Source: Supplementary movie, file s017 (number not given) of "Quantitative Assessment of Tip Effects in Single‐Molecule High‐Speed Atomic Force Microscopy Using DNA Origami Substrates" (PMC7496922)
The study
The authors use triangular DNA origami carrying biotin as a cell-free, single-molecule assay to ask whether the scanning tip of a high-speed atomic force microscope affects streptavidin-biotin binding. Each triangle has one single biotin in the centre of each of its three sides (monodentate sites) and one biotin pair per side, near a corner (bidentate sites), six sites in all.

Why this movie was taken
It is one of a series recorded at different line rates and set point ratios. Triangles on mica were incubated with excess streptavidin for at least 1 h, then scanned continuously for about 10 min, with free protein still in solution. Single panel, 1 x 1 µm, false-colour AFM image without fluorescence; streptavidin appears as small bright spots on the triangles. Free amplitude 3.3 nm. Frames are about 10.2 s apart (clock 10 to 604 s), which implies a line rate of 50 Hz; the set point ratio (0.7, 0.8 or 0.9) is uncertain. Scale bar 200 nm.

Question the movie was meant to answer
Does streptavidin occupancy of the single-biotin and paired-biotin sites change during continuous scanning, and do the two kinds of site differ?

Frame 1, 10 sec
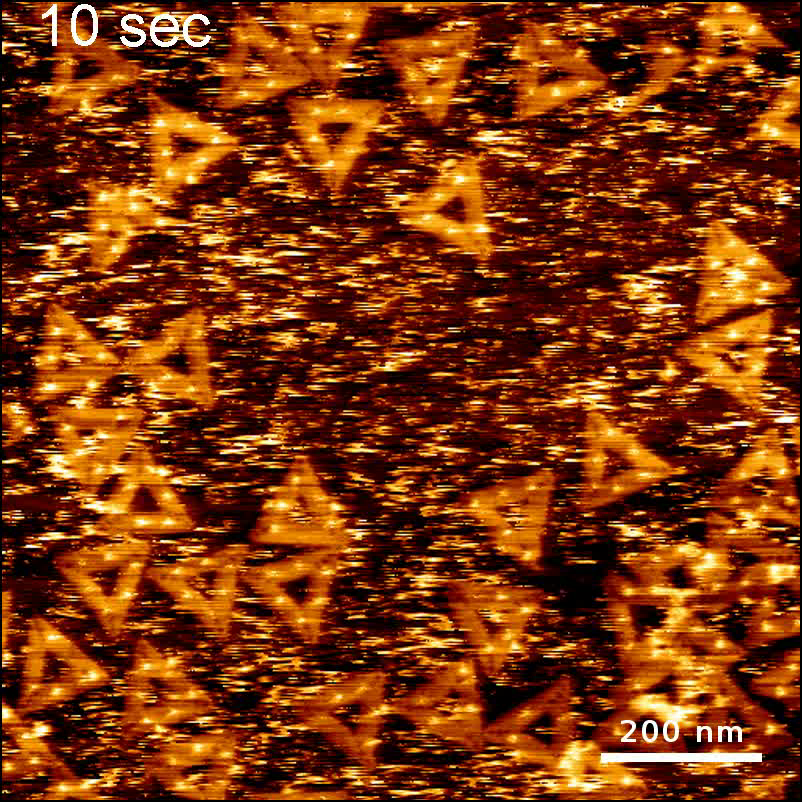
Each DNA origami triangle is a flat raft of folded DNA lying on mica, probably held there by cations bridging two negatively charged surfaces. It presents six biotin sites to streptavidin, a tetramer about 5 nm across with four biotin pockets. At a single-biotin site one pocket holds the protein. At a paired site two pockets can engage, so if one bond breaks the other can keep the protein in place until the first re-forms. In bulk solution streptavidin-biotin dissociates over hours to days, so substantial loss within ten minutes would point to the tip pulling or knocking protein off. Free streptavidin can refill an emptied site, so occupancy reflects both loss and rebinding.

After at least an hour of incubation, binding is well advanced: most triangles carry several discrete, taller spots along their sides, each probably one streptavidin. Not every triangle shows all six; some sites may be empty, lack a biotin strand, or have been missed in this scan. Between triangles, short streaks along the scan lines suggest weakly adsorbed streptavidin moving on the mica faster than the tip can image it, whereas the bound spots stay compact. Most triangles are intact and separate, but some overlap or crowd together, where individual sites cannot be assigned reliably.

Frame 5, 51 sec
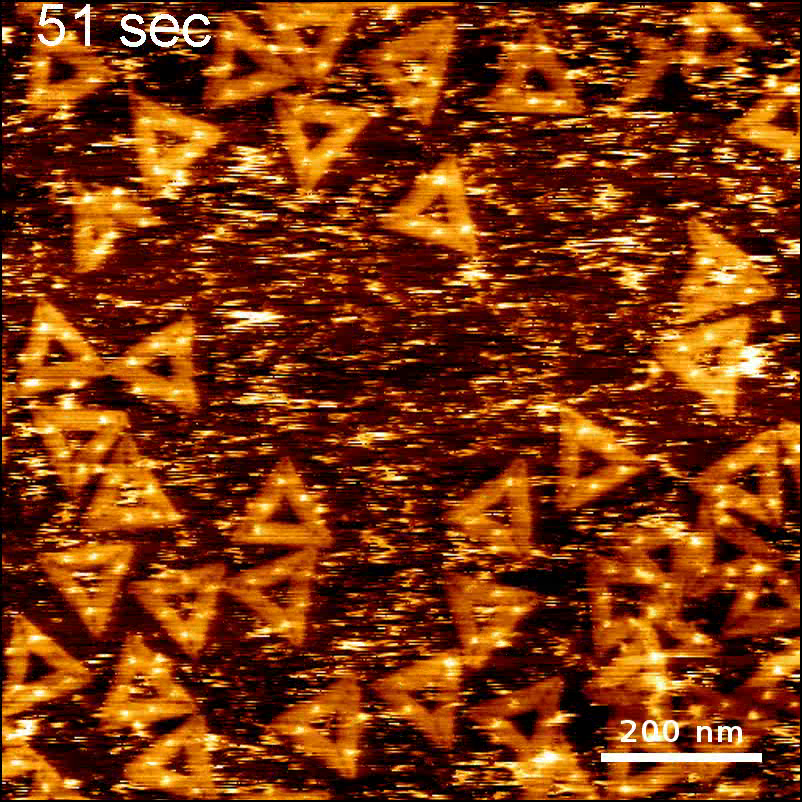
The origami rafts are held on the mica loosely enough to turn and slide, while most of their streptavidin stays attached. One raft near the top edge keeps roughly the same heading until 40 s, then appears turned by about 20° at 51 s, and its neighbour turns by about 25° between 31 and 51 s. Neighbours turn by different amounts, so this is real motion on top of the shift shared by the whole field, which is drift. Probably the cation bridges break and re-form continually, letting thermal motion or tip pushes move a raft without peeling it off.

Followed in the frame of its own raft, the streptavidin falls into two sets: three spots in the middle of the sides, the single-biotin sites, and three nearer the corners, the paired sites. Some rafts carry the mirror-image pattern, so they probably landed on their other face. Averaged over 15 rafts that can be followed, the mid-side spots already stand out about a sixth less than at 10 s, while the paired ones are undiminished, so loss may be starting where one bond holds the protein. Streaks persist between rafts, so mobile protein remains available for rebinding.

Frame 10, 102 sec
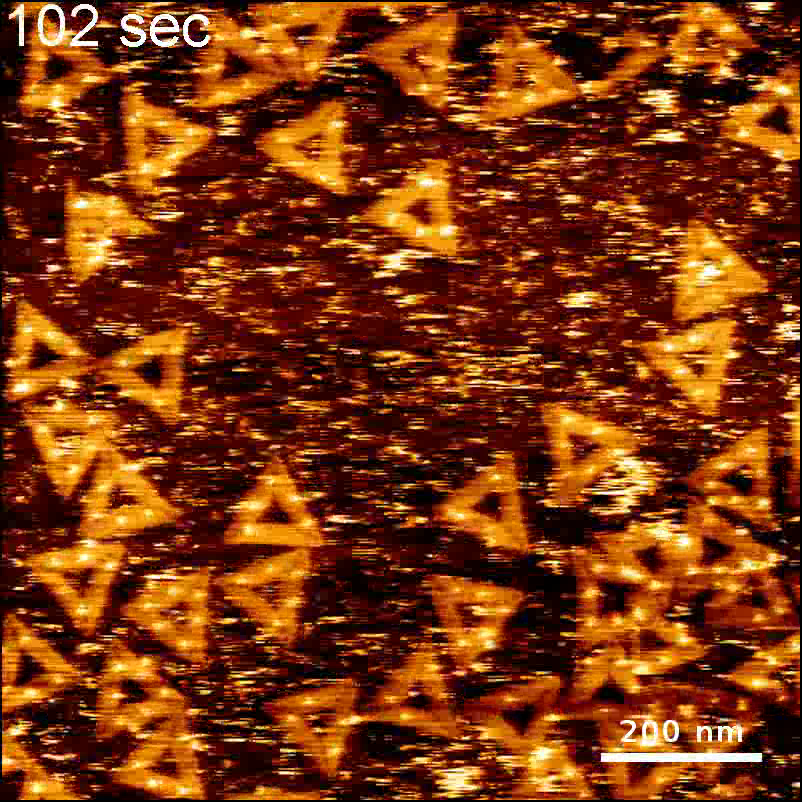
The origami rafts keep turning in place, and their streptavidin mostly turns with them. The raft up and to the left of the isolated central one keeps its heading until about 61 s, then swings by roughly 20° by 92 s and nearly 30° by 102 s. Another near the bottom edge reorients within a few scans, while many neighbours barely change. Such uneven motion argues for occasional release of the DNA-mica contact rather than drift; whether heat or the tip triggers it cannot be told here.

Protein also gathers reversibly. A tall, ragged patch beside one right-hand raft fades by about 81 s, and another appears beside a different raft, faint at 92 s and larger at 102 s. These are probably loosely adsorbed streptavidin or small aggregates, too mobile to image as compact spots, and they can hide nearby sites.

The two kinds of anchor now part ways. On rafts that can be followed, the mid-side spots at single-biotin sites have lost about a third of their average contrast since 10 s, while the spots at paired sites are unchanged. A second bond probably holds the protein while the first re-forms, so one rupture is not enough to free it.

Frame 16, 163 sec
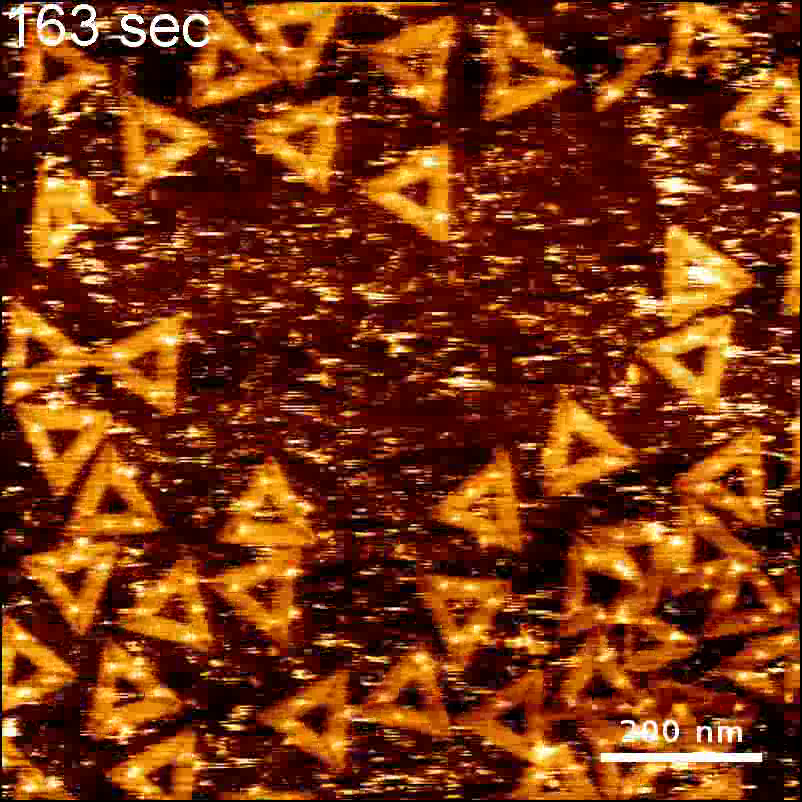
The rafts alternate between small turns and longer holds in a new heading. The isolated raft in the upper centre turns by about 15° between 112 and 133 s and stays near that heading through 163 s. The raft right of centre turns by about 25° between 122 and 133 s and holds, close to the heading it had at 51 s, so its contacts probably re-formed there. A misshapen raft near the left edge slides about 40 nm, mostly after 143 s, while its neighbours hardly move.

The paired biotins keep their streptavidin through this movement: the isolated raft carries all three corner-side spots throughout, as two-point anchoring predicts. The single-biotin sites are thinning out. Averaged over the rafts that can be followed, their spots have lost roughly two fifths of their initial contrast by 163 s, and individual mid-side spots go missing and stay missing for many scans.

The ragged patch beside the right-of-centre raft is gone by 112 s, supporting weak adsorption. Mobile protein on open mica thickens into a band near 143 s, then thins by 163 s. That may reflect redistribution or altered tip tracking, so it does not establish depletion of free streptavidin.

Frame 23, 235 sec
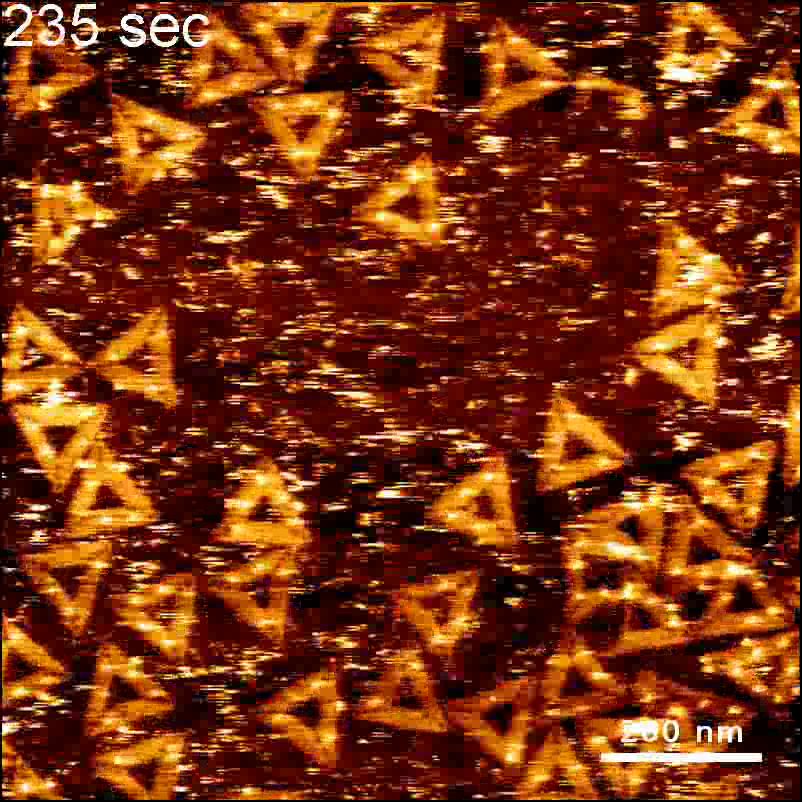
The rafts keep releasing and regaining their grip on the mica, and crowding now shapes where they settle. The lower-central raft creeps round after 153 s, jumps about 15° at 194 s, then turns back by about 20° by 225 s. The raft at upper left of centre swings by about 20° between 194 and 204 s and stays turned. The isolated one turns by about 20° between 184 and 204 s, then swings back past its earlier heading by 235 s.

In the lower-right cluster, tangled outlines give way by about 215 s to rafts lying side by side. Probably small movements let overlapping rafts slip into the free gaps, where neighbours then restrict rotation. A thin DNA piece near the top right changes from a short rod to a bent one, suggesting a broken or incomplete origami without the stiffness of a closed triangle.

The single-biotin sites have by now lost about half of their streptavidin signal relative to 10 s, whereas most paired sites still carry a spot. Streaks remain about as dense on open mica as before, so the loss is probably not a shortage of free protein; emptying now outpaces refilling at singly bound sites.

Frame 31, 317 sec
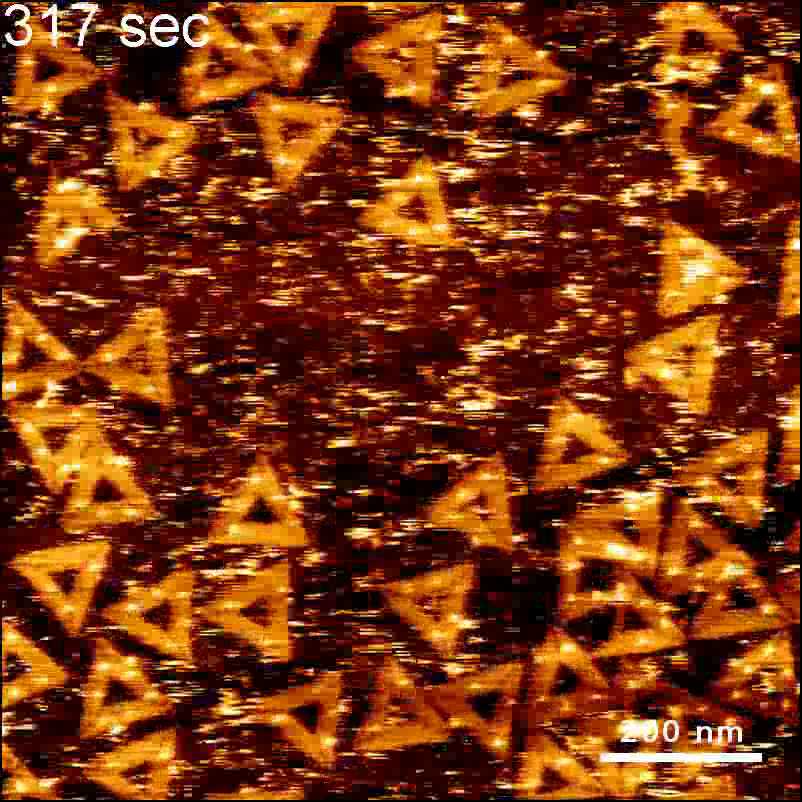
The thin DNA piece near the top right now behaves as a loose fragment. At 235 s it touches a raft's corner, but by 245 s it stands clear, then turns and changes between a hooked rod and an open wedge, ending roughly 80 nm away beside another raft. The raft it left stays a closed triangle. The piece is about as wide as a raft's arm, so it is probably part of a broken origami rather than a single strand, held by fewer mica contacts than a whole raft.

The isolated raft rocks further, turning by about 15° to 276–286 s before swinging partly back by 317 s, without travelling far. Beside it, a tall protein patch appears at 266 s and is gone by 276 s, consistent with weak adsorption. By contrast, tall material over the middle of the upper raft in the right-hand pair has been there since the first scan and stays put. It may be streptavidin caught in the central opening, or a second layer, rather than protein held at a biotin site.

Halfway through the recording, the single-biotin sites have lost about 60% of their streptavidin signal, and many rafts show empty side centres. Paired sites remain mostly filled, so the two anchors clearly differ.

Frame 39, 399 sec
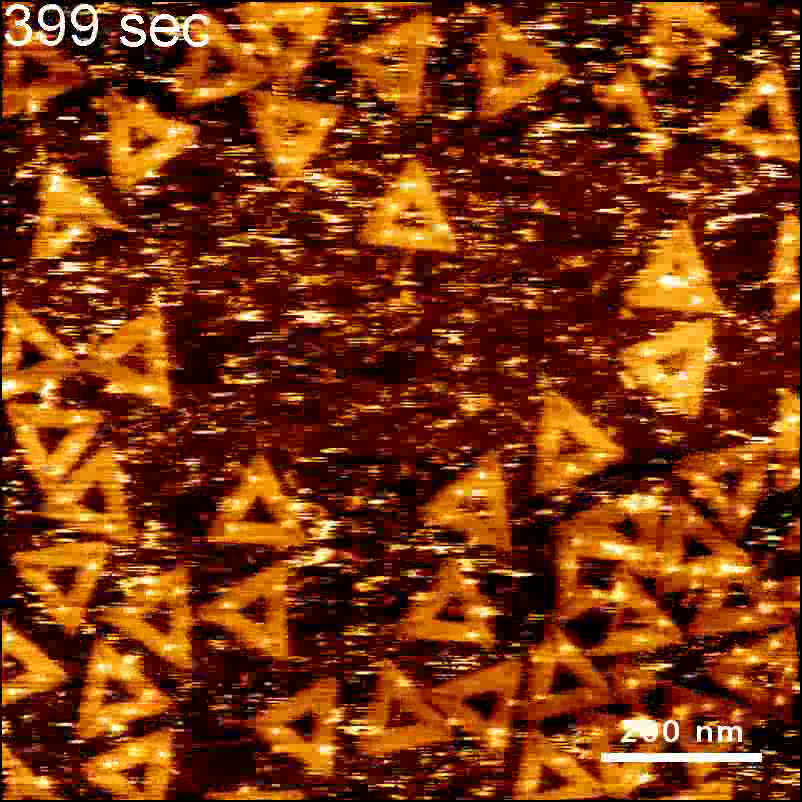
The rafts settle into new headings while the DNA carries bound protein with it. The upper raft of the right-hand pair turns about 30° between 327 and 338 s and then holds, its flat side now facing its neighbour, which may limit further rotation. The tall material over its middle stays there through the turn and to 399 s, so it is retained by this raft rather than drifting past. Trapping in the opening remains a guess.

The lower-central raft turns in steps, ending roughly 35° from its 317 s heading, and the isolated raft finishes apex-up. On the left, two touching rafts separate as the lower one rotates. The loose DNA piece keeps a hooked rod shape from 348 to 389 s and mainly pivots, as a stiff origami fragment would.

The single-biotin sites have stopped emptying on average: about two fifths still carry streptavidin, the same as at 317 s, while more than four fifths of paired sites do. On the right-hand raft of the left pair, a side centre that had looked empty for minutes gains a spot near 358 s and keeps it. Probably free protein now refills singly bound sites about as fast as they empty.

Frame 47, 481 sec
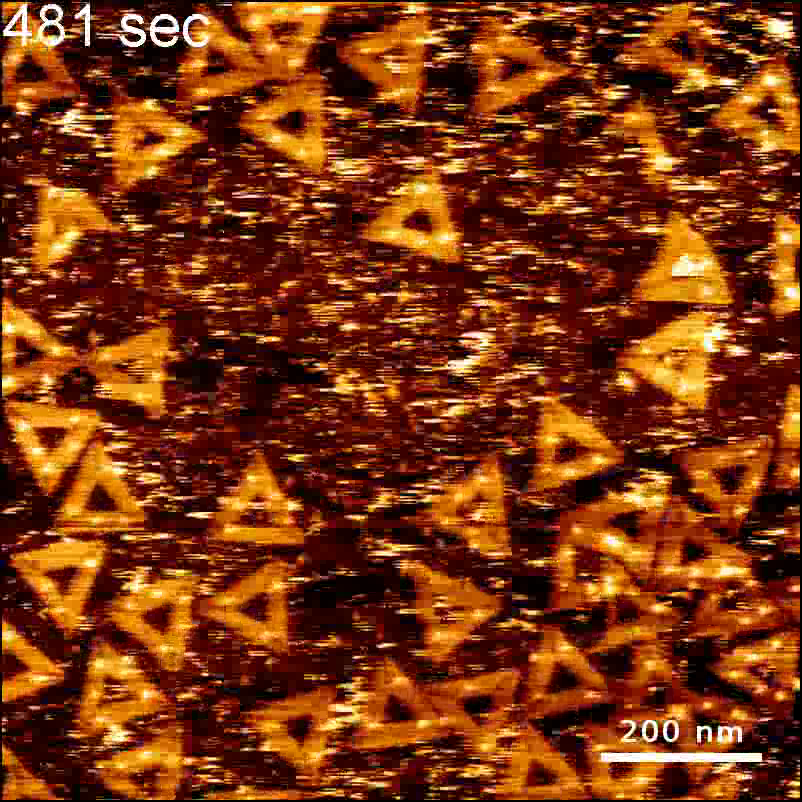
The rafts continue to turn in steps, and the isolated one shows most clearly that bound streptavidin travels with its DNA. It swings about 20° by 409 s, roughly holds that heading until 460 s, then turns partly back by 471 s. The spots that keep their arrangement throughout are the three at its paired sites, as doubly anchored protein should. In contrast, the material that crossed its central opening from 389 s is gone by about 420 s and stays away, so it was probably loosely held.

The lower-central raft rotates by about 40° between 399 and 419 s and then holds. The raft to the upper left of the isolated one turns by about 30° between 419 and 450 s, so the releases are independent. On the left, one of the recently separated rafts rotates until its side lies along its neighbour's, probably limited by contact.

In the right-hand pair, tall material still covers the upper raft's middle. New tall patches at 481 s, one at the lower raft's corner, suggest protein is still abundant. Occupancy is steady: about two fifths of single-biotin sites and four fifths of paired sites carry streptavidin, little changed since 399 s.

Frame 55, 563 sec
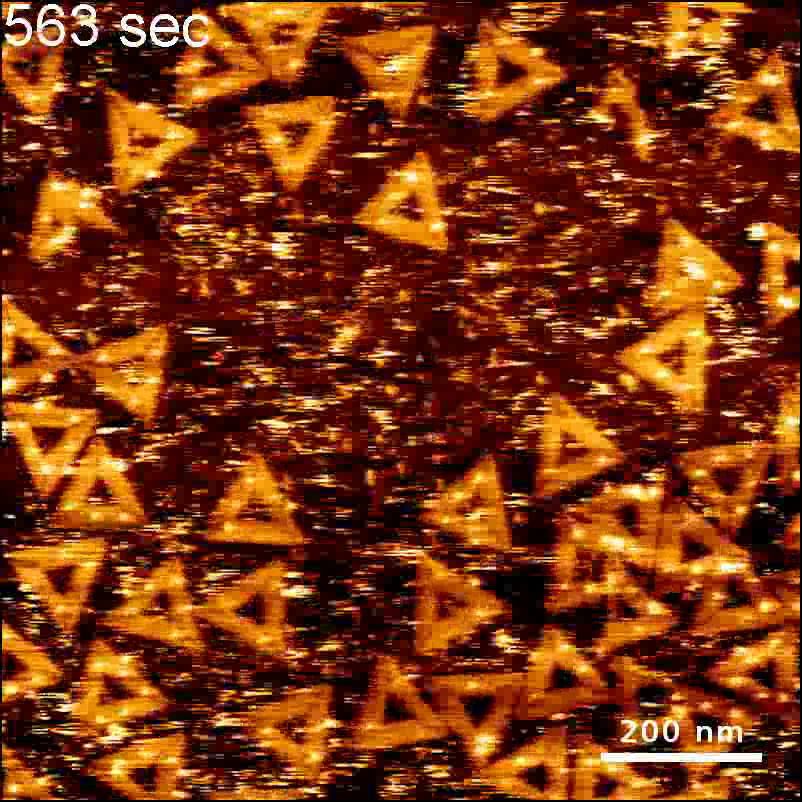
The rafts can switch back and forth between headings before their mica contacts hold, as the one to the upper left of the isolated raft shows. It swings nearly apex-down by 491 s, returns near its old heading by 522 s, then turns apex-down again by 542–552 s and is still so at 563 s. The isolated raft tilts by about 10° by 522–532 s and is back by 542 s. Probably some contacts hold as pivots while others break and re-form.

The upper raft of the right-hand pair also turns, by about 25° at 491 s, back to the heading it had before 327 s. Contact with its neighbour therefore does not lock it in place, which weakens my earlier suggestion. Tall material stays over its middle, though it images somewhat lower from 501 s, whereas the patch at the lower raft's corner is gone by 491 s, as expected for weakly adsorbed protein.

After more than nine minutes of scanning, the streptavidin that remains sits mainly at paired sites. About four fifths of these still carry a spot, against two fifths of the single-biotin sites. Neither figure has moved much in this interval, so loss and rebinding look close to balanced.

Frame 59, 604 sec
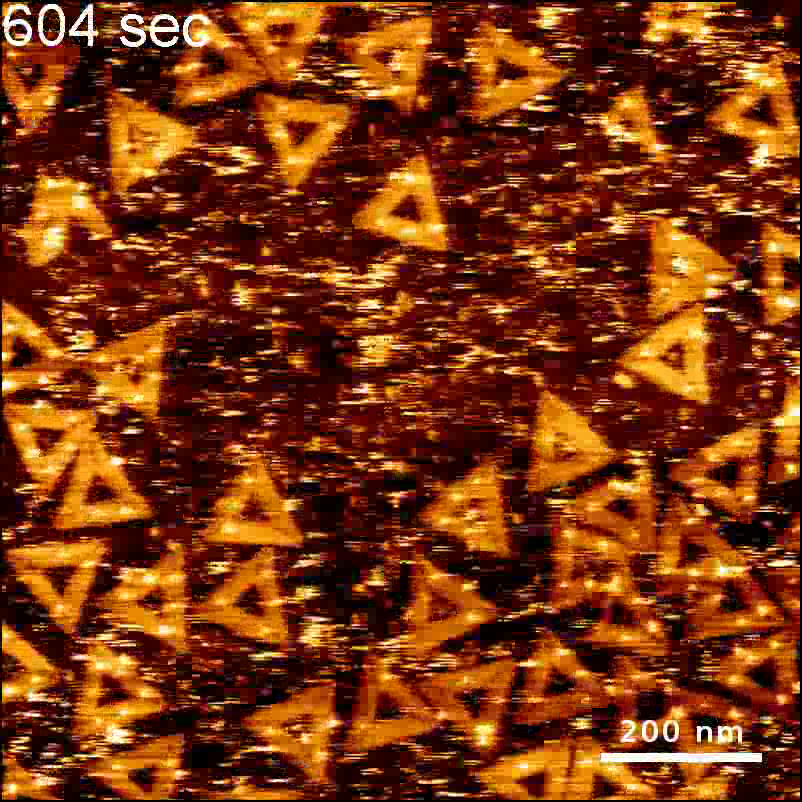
The rafts are still loosening and regripping at the end of ten minutes, so scanning has neither fixed them to the mica nor swept them off. The raft to the upper left of the isolated one tilts away from its apex-down heading at 573 s, then swings back by about 25° in stages to 604 s. One at the upper edge of the lower-right cluster turns by 573–583 s and holds, even though it is crowded. The isolated raft barely moves, and its central opening ends clear.

On the upper raft of the right-hand pair, the tall material still covers the middle at 604 s, lower than in the first minutes but never giving way to an open centre. It was probably retained without a specific bond, or belongs to a second layer.

The loose DNA piece now looks like a small wedge, which fits a corner fragment of a broken origami.

Streptavidin ends the recording unevenly distributed. Among 15 rafts that can be followed, about 15–18 of 45 single-biotin sites carry a spot, against about 36 at the start; for paired sites the change is only from about 41 to about 36. Streaks are as dense as at the beginning, so free protein is not exhausted. Scanning therefore probably strips singly bound protein, while a second bond largely protects it.

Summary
DNA origami rafts lie on mica, probably held by cation bridges, and display biotins that anchor streptavidin. At 10 s most rafts carry compact spots in the middle of each side (single biotins) and nearer the corners (paired biotins), while streaks between rafts suggest weakly adsorbed protein moving faster than the scan.

The single-biotin sites empty steadily. Their average signal drops by about a third by 102 s, half by about 200 s and 60% by 317 s, then levels off. The paired sites stay mostly filled.

The mica contacts give way throughout: individual rafts rock, turn by about 15–30°, and sometimes reverse, independently of neighbours, carrying their paired-site protein with them. The raft up and to the left of the isolated one turns by 102 s and flips repeatedly from 491 to 552 s. By about 215 s, overlapping rafts at lower right lie more side by side. Tall loose patches come and go within tens of seconds, although material over one right-hand raft's middle is present in every scan. At 604 s the rafts remain and mobile protein is as dense as at the start.

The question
Yes to both parts. On 15 rafts that can be followed through their turns, occupied single-biotin sites fall from about 36 of 45 to about 15–18, with a time constant near 130 s, and then plateau. Paired sites fall only from about 41 to about 36 of 45. Plain DNA on the same rafts, read as a control, shows no such decline, and the persistent paired spots argue against a blunted tip or image quality as the cause. About one control position in ten is miscalled as occupied, so the counts are approximate.

The tip is the likely cause, though nothing in this movie reports force. Two other movies of the series, with scans about 13 s and 51 s apart, showed no comparable single-site loss over ten minutes, on only five or six rafts each. High-speed scanning also strips singly bound streptavidin from another origami while sparing doubly bound protein (PMC11475364). The plateau probably means that free streptavidin refills sites about as fast as they empty; one site clearly refills near 358 s. Loss and refilling within one 10 s scan cannot be seen.

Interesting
First, rafts often rest with a side roughly perpendicular to the scan lines: about 71% of headings lie within 15° of this, against 50% expected by chance. The mica lattice or the tip's sweep might favour certain orientations. Confidence is low, because only 16 rafts contribute. Rotating the scan direction, then separately the mica, would distinguish these.

Second, tall material covers one raft's middle for the whole recording, including through its turns near 338 and 491 s, and only images lower from about 501 s. Streptavidin may be caught in the central opening without a specific bond, or two rafts may be stacked. The persistence is clear, but the identity is a guess. Biotin-free origami, biotin-blocked streptavidin and origami without an opening would test it.

Third, crowded rafts at lower right shift from tangled outlines toward side-by-side packing by about 215 s. Weak adhesion may let them correct overlaps, as in two-dimensional assembly. I am moderately sure of the rearrangement, not of what drives it. Varying cation concentration, and comparing continuous scanning with widely spaced images, would separate thermal motion from tip pushing.

